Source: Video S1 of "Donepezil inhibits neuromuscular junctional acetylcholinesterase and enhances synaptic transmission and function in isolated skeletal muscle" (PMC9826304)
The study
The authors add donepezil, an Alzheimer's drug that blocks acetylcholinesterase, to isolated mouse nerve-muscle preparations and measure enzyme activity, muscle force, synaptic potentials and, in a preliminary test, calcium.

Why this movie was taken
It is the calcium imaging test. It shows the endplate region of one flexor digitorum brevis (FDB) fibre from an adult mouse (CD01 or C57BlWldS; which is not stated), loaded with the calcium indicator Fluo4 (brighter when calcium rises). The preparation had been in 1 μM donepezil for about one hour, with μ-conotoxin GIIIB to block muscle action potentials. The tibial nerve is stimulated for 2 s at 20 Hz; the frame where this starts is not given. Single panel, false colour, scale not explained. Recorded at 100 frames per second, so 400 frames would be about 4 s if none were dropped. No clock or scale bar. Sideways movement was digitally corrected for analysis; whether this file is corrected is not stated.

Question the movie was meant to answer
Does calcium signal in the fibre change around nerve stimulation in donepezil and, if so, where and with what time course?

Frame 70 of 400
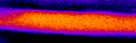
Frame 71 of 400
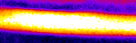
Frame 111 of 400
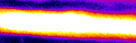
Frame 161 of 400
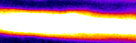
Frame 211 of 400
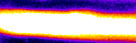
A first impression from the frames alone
Calcium rises along the whole visible segment despite μ-conotoxin. Frames: signal jumps along the whole segment at frames 70 and 71, with no travelling front and no endplate lead, and stays high for about 200 frames. Knowledge: μ-conotoxin GIIIB should block muscle action potentials, and calcium cannot diffuse this far in 10 to 20 ms. Inference: block may be incomplete. Alternatively, prolonged endplate potentials under donepezil may spread electrotonically along the short fibre far enough to gate sarcoplasmic reticulum release without spikes. The second option would be a route to contraction that bypasses sodium channels.

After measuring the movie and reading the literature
Whole-fibre calcium rise despite spike-blocking toxin
In one mouse muscle fibre given donepezil and a toxin meant to stop muscle spikes, nerve stimulation raised calcium along the whole visible length within two video frames; the authors plot this but discuss only the nerve contact site, and whether spikes were really absent was not measured.

What cannot be tested comes first: nobody recorded voltage in this fibre, there is one fibre and one train, and the paper has no second movie. The cause of the signal is therefore open.

What is seen is clear. Calcium dye brightens along the entire visible segment in a single frame: 17 of 17 bins cross baseline + 6 SD at frame 70, none earlier. That frame is unclipped and shows no endplate peak. By frame 71 most of the rise is complete and much of the display is at its ceiling, so the plateau says little about uniformity. After about 201 frames the flanks fall to half by frames 286-292 and the endplate bins by 297-303. So there is a fibre-wide phase tied to the train and a slower endplate tail.

This is not hidden. Figure S2B plots the extrajunctional trace rising alongside the endplate trace. The text discusses only the prolonged endplate signal, and notes that contraction persists in toxin when the enzyme is inhibited.

Two causes remain close. Passive spread of donepezil-prolonged endplate potentials is favoured by the fibre being described as isopotential, by potentials lasting about 27 ms instead of 10, and by toxin abolishing signals in drug-free muscle. Residual spikes are favoured by the speed: near-full rise within about 20 ms leaves no time for summation, many recorded endplate potentials (about 26-46 mV) would not reach the roughly -30 mV needed for release by spikes in mouse muscle, and in omethoate plus toxin single shocks lit only endplates. Drug-free controls do not settle it, because a longer depolarisation could rescue a partial block. I put passive spread at 47% and residual spikes at 42%. The spatial profile gave mixed slopes and does not decide; in so short and isopotential a fibre it could not.

The nearest published work, PMC9361872, already argues for sodium-spike-independent force after enzyme inhibition, assigned to the endplate region alone. What would be new is fibre-wide release driven by endplate potentials; that is a hypothesis.

A side note for the authors: a faint ripple of 98.5 cycles in 201 frames occurs only in the train, with nothing at the period 20 Hz predicts. It may mean stimulation nearer 50 Hz, but it is field-wide and relatively stronger in dark areas, so its source is uncertain. Recording voltage during imaging, with more toxin, would settle the main question.

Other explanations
1. Incomplete block: residual sodium spikes, perhaps rescued by longer EPPs. About 42%. For: near-full rise within two frames with no endplate lead; prompt flank decay after the train; material at the upper edge rises in the same frame (7 to 26, then 67); the toxin dose for this fibre is not stated, and the sister imaging used 0.5 uM against 1-2 uM for recordings. Against: drug-free controls were blocked, but these do not exclude rescue of a partial block. Untested.
2. Scattered light or focus change making an endplate event look fibre-wide. About 7%. For: wide field, gap brightening, contraction. Against: frame 70 has no endplate peak, under 1 px movement, and a fibre rise well above the gap.
3. Calcium diffusing or regenerating outward from the endplate. About 3%. Against: 17 of 17 bins start together. The late endplate tail may still be regenerative.
4. Direct muscle stimulation by the electrode. About 1%.
Passive decay along this window cannot separate passive spread from spikes, because the fibre is said to be isopotential; a whole-fibre map or voltage recording is needed.

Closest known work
PMC9361872 (opened), nearest. Same group, muscle and dye, with omethoate. Same: nerve-evoked tetanic force and Ca signals in uCTX-GIIIB when AChE is inhibited, and an explicit statement that sodium-channel regeneration is not required. Differs: credits 'the endplate region alone'; 2 Hz signals discernible only at NMJs. Text read; its images and videos not seen, so fibre-wide brightness in its tetani is unchecked.
PMC8730720 (opened): Ca release in mouse muscle follows voltage area above -30 mV; K+-depolarised spikes, not EPPs.
PMC9826304 (source; opened).
Left as new: only the proposal that fibre-wide release during the train is driven by EPPs without spikes, and that is untested. Dissanayake 2021 and Hong & Chang 1993, cited there, were not read.

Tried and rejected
Travelling front or endplate lead: none, 17 of 17 bins start together. Electrotonic gradient in frame 70: came out mixed in sign, so it supports neither route. Uniform plateau as evidence: dropped, display clipped. EPP summation as the cause of onset: dropped, since the rise is nearly complete by frame 71. Repeated frames: none.
Ripple: lamp flicker is not favoured (absent after the train at matched brightness), nor codec alternation (phase steady at 0.490, not at 0.500), nor motion alone (R2 0.03 against 0.33 for intensity). At 100 fps it is about 49 Hz, so stimulation nearer 50 than 20 Hz is possible (the sister study used 20-50 Hz), but its source is unproven and I do not use it as evidence for the mechanism.
Searches for direct imaging of spike-free fibre-wide release found none.

